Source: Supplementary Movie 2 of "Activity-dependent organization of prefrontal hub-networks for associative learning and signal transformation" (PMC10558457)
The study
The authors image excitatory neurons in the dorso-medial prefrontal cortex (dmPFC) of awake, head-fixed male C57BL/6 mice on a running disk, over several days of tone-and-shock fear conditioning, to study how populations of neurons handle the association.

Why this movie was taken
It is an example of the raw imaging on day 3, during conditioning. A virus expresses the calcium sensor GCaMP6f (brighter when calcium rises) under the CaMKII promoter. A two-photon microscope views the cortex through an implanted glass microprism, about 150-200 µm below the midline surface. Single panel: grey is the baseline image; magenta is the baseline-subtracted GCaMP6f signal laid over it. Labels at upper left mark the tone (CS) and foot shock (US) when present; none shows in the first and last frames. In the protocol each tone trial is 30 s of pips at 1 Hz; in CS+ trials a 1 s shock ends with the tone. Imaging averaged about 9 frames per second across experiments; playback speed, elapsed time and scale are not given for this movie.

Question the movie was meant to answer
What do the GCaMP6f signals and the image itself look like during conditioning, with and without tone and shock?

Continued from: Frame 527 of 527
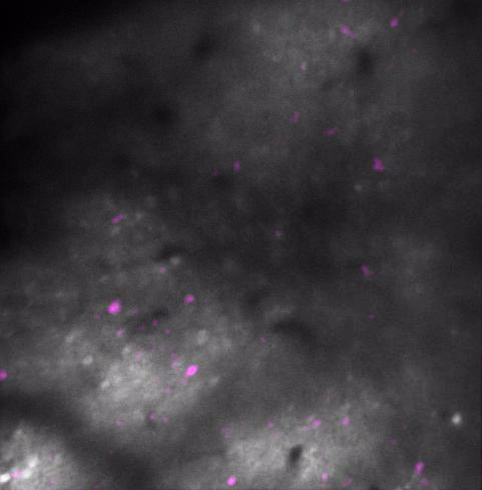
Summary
Excitatory neurons of the dorso-medial prefrontal cortex report their firing through GCaMP6f, which brightens as spikes admit calcium and fades as calcium clears. Without stimuli, activity is sparse and rotates between cells (frame 1). A local burst peaks at frame 45 and ends soon after 49, a brief second regional event appears by frame 101, and different cells are active by frame 157. CS+ is shown from frame 194 to 393, and begins without a field-wide volley. Partway through the tone, a fast, widely shared rise (frames 266-269) leads into local bursts (to about 330) and then a lull. US is marked in frames 386-393. Activity starts to climb at about frame 381, grows steeply under the label and peaks at 391, concentrated around the vessel-like spot and neighbouring tissue. It outlasts the labels. A second wave recruits the brightly labelled region, peaking near frame 405 and collapsing by 415. Sparse firing returns, another unprompted volley peaks at frame 508, and scattered activity remains at 527. Times are frame numbers: a 30 s tone over 200 frames would mean about 7 frames per second, but playback speed is not given.

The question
The movie answers this clearly as an example of the signal, but only partly for stimulus effects. Grey baseline shows uneven expression, bright bodies, diffuse glow and dark, probably vascular structures. Over it, active neurons appear as compact somata, sometimes with mottling that probably comes from dendrites, axons and out-of-focus cells. Without stimuli, sparse cells rotate (frames 1, 157, 481, 527). The tone adds no clear onset response: the average active area before the shock period is about two-thirds of the pre-tone level. The shock period gives the most extensive change (best at frame 391), nearly twice the largest unprompted volley, although about a quarter of that area is already active in the frame before US. The authors report that the stimuli did not disturb image acquisition. One trial without running, movement or control-trial data cannot show that any cell is tone-responsive or has learned.

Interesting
First, regional volleys arise with no marked stimulus (frames 37-49, 505-513). The companion day-4 movie, apparently of the same field, shows spontaneous regional mottling too. Its raw image barely shifts during one such event but does shift slightly during another, so mottling need not be movement, though movement may add to it. I am confident that volleys occur but not of their cause. Recording running, pupil and movement, with silencing of candidate inputs, would help.

Second, the shock-period response begins about five frames before its label and later moves from the vessel-like spot to the brightly labelled region (frames 381-407). The early start could be frame averaging, label timing, a coincident volley or shock expectation; the later move could be sequential recruitment of subnetworks or delayed arousal. I am sure of the order in this trial, not that it repeats. Aligning many shocks, including unpaired and omitted ones, to unsmoothed frames would test both.

Third, an isolated body that is bright at baseline shows no appreciable added signal anywhere in the movie, and no matching body is seen at the corresponding place in the day-4 movie. It may be an unhealthy or overfilled neuron, a non-neuronal bright body, or a cell lost to a small change of plane. I am unsure. Its depth profile, emission spectrum and nuclear GCaMP6f filling would distinguish these.

